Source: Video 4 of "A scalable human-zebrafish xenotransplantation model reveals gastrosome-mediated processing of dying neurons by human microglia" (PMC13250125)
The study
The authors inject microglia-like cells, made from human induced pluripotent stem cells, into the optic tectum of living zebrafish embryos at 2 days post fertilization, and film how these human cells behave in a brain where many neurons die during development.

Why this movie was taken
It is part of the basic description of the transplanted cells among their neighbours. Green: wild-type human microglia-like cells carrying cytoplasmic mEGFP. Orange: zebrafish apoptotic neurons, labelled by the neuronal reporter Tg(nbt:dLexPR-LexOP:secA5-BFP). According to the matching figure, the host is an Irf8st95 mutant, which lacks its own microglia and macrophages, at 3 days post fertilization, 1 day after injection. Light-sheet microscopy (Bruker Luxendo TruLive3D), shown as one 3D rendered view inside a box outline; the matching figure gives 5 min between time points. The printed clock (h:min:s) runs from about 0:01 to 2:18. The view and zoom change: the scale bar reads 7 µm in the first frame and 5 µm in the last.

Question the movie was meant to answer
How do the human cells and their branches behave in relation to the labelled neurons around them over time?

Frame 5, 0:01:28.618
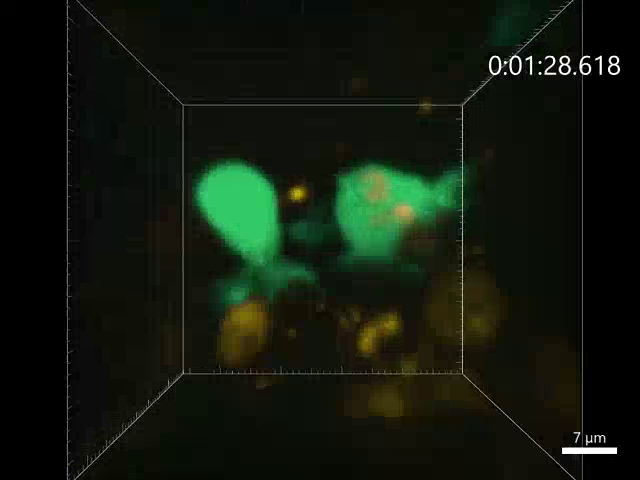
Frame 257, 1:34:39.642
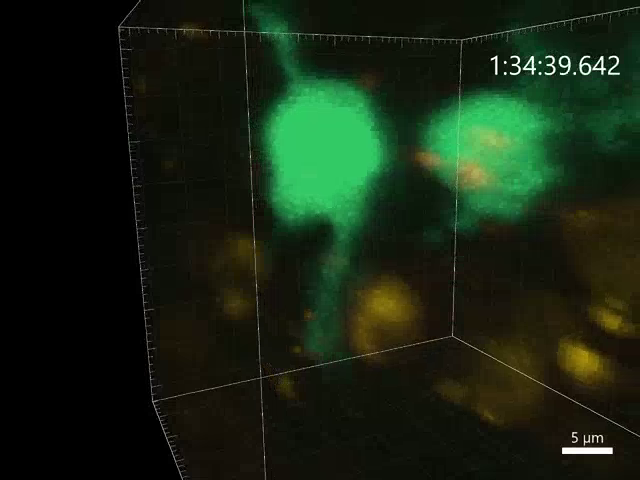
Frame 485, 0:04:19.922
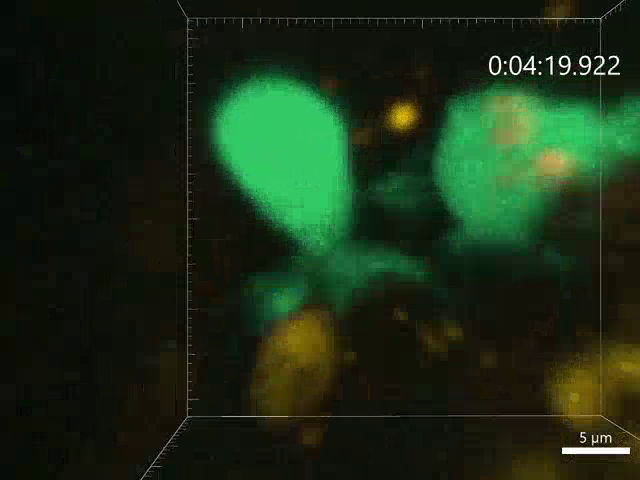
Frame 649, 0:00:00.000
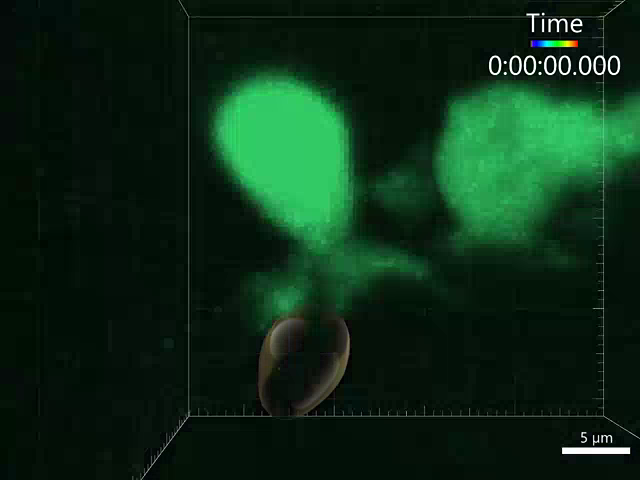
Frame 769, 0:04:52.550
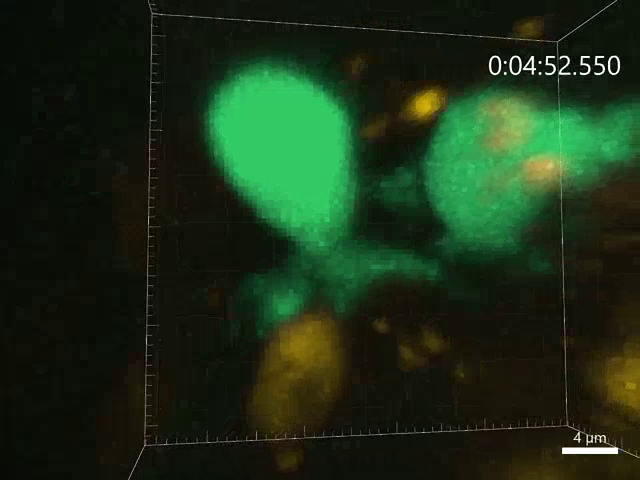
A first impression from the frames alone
The cell returns to the same body again and again over two hours without enclosing it. Seen: the cell withdraws at about 0:05, holds the body with two arms at 0:10-0:20, largely lets go at 0:25, returns by 0:33, reaches around it at 0:55, dismantles most of this at about 1:00, and makes further visits at about 1:06 and 1:31-1:34. The body stays about 6 µm wide and marked. Known: zebrafish's own microglia also abort many cups (PMC9674339). Inference: this pattern looks more like serial testing of one target, or failure to commit, than a single slow engulfment. Whether contact leaves a memory or a local cue that brings the cell back is unknown.

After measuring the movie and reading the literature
Human microglia grips and releases one corpse
One transplanted human microglia-like cell partly wraps and lets go of the same dying fish neuron without swallowing it in about two and a half hours, as the paper itself shows, and this clip cannot show that the cell returns to it on purpose.

What could not be shown comes first. The idea that the cell comes back to this body in particular needs more contact with it than with equally near empty space. I ran that test in the rendered view and it came out against the idea: the body is contacted in 15 of 30 samples, and a same-size volume at the same distance, 30 degrees to the side, also in 15 of 30. The test is imperfect, since a branch can cross empty space but not a solid body, and orange hides some green. Depth slices, faster sampling and more cells are not available.

What is seen, in one cell and one body, is simple. The cell sits about 15 µm from a stationary annexin-marked body some 7 µm wide. It touches it, withdraws at 0:05, grips it with two arms at 0:10-0:20 (50-58% of the outline), and mostly lets go at 0:25. It lies beside it at every sample from 0:30 to 1:15, wraps it most widely at 0:55 (64-69%), and unwraps by 1:00 (images). In the last ten samples there is no contact, and the body is still there with its size and brightness unchanged. It is never enclosed.

The list of returns is inflated. Four of the listed events belong to one continuous contact. The 1:31-1:34 visit depends on the threshold: about 1 µm away at the middle setting, 0.3-0.4 µm at the lower one in one view, so it is unresolved. A fair count is two or three bouts and one uncertain. The rewind and replay in the file do not create these bouts.

The most likely meaning is aborted cup formation by a branch that tends to stay on that side of the cell. That is inference; the choice of target and the mechanism are untested. The same cell later wraps a second marked body. Of three other movies opened, Video 7 shows one cell surrounding, releasing and surrounding one target again before eating it. Video 6 shows a single continuous engulfment, and Video 11 was not scored.

The paper already reports this. Its text speaks of transient, repeated contacts and of re-engagement after failed cups, and Fig. 2C shows this same cell on this same body at 0:09:56 and 0:54:56. The nearest earlier paper I opened, PMC9674339, reports about 40% aborted cups in zebrafish microglia. What is left is a short time course of a single cell. The event is genuine but ordinary.

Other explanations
1) A persistent downward branch that lies beside the body by position, with no special return (about 0.33). For: a check (equal contact at +30 degrees); a check (the body's sector occupied 25/30, neighbouring sectors 20/30 and 15/30); continuous contact 0:30-1:15. Against: two-armed wraps at 0:10-0:20 and 0:55 follow the body outline by eye and in the authors' segmentation; the virtual control is imperfect, because green can cross empty space but not a solid body, orange hides green, and negative angles include the neighbouring cell.
2) Target-specific memory or recall cue (about 0.03). Against: a check, too few independent returns, later wrap of a second body. For: the left body is touched less often, but it is dim, near the box edge and its tracking drifts.
3) One slow engulfment (about 0.02). Against: last 10 samples without contact, no displacement.
4) Projection artefact for the early grips (about 0.02). Against: rotation in a check. It remains open for 1:30-1:35.
Replay counted as returns: excluded for the listed times, but 0:30-1:15 is over-split.

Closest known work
PMC13250125 (source; opened): same cell, same body, same idea. Left as new: only a 30-sample time course of one cell and a control showing no selectivity in projection.
PMC9674339 (opened): zebrafish microglia start about 10 cups per hour, about 40% aborted; aborts said to be independent of target and distance, citing Mazaheri 2014 (not opened). Differs: fish cells, 30 s sampling; the passages read do not follow returns to one corpse.
PMC4553390 (opened): spinal microglia inspect an ablation site, extend and retract processes and leave.
PMC10820749 (abstract only): Müller glia cups hand corpses to microglia.

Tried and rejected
Fixed ring around the body: misses off-centre grips, replaced by edge gap and outline coverage. Green reach in 12 directions: inconclusive. Virtual bodies at equal distance: no excess contact with the real body, so a claim of selective return was dropped. My first reading of 1:31-1:34 as a near miss was dropped too: at the lower threshold the gap closes to 0.3-0.4 µm in the replay view. Tracking of the dim left body drifts, so its contacts are judged mainly by eye. Video 7 has no tracking mark before 50 min or in its last two frames, so its ending is judged by eye.

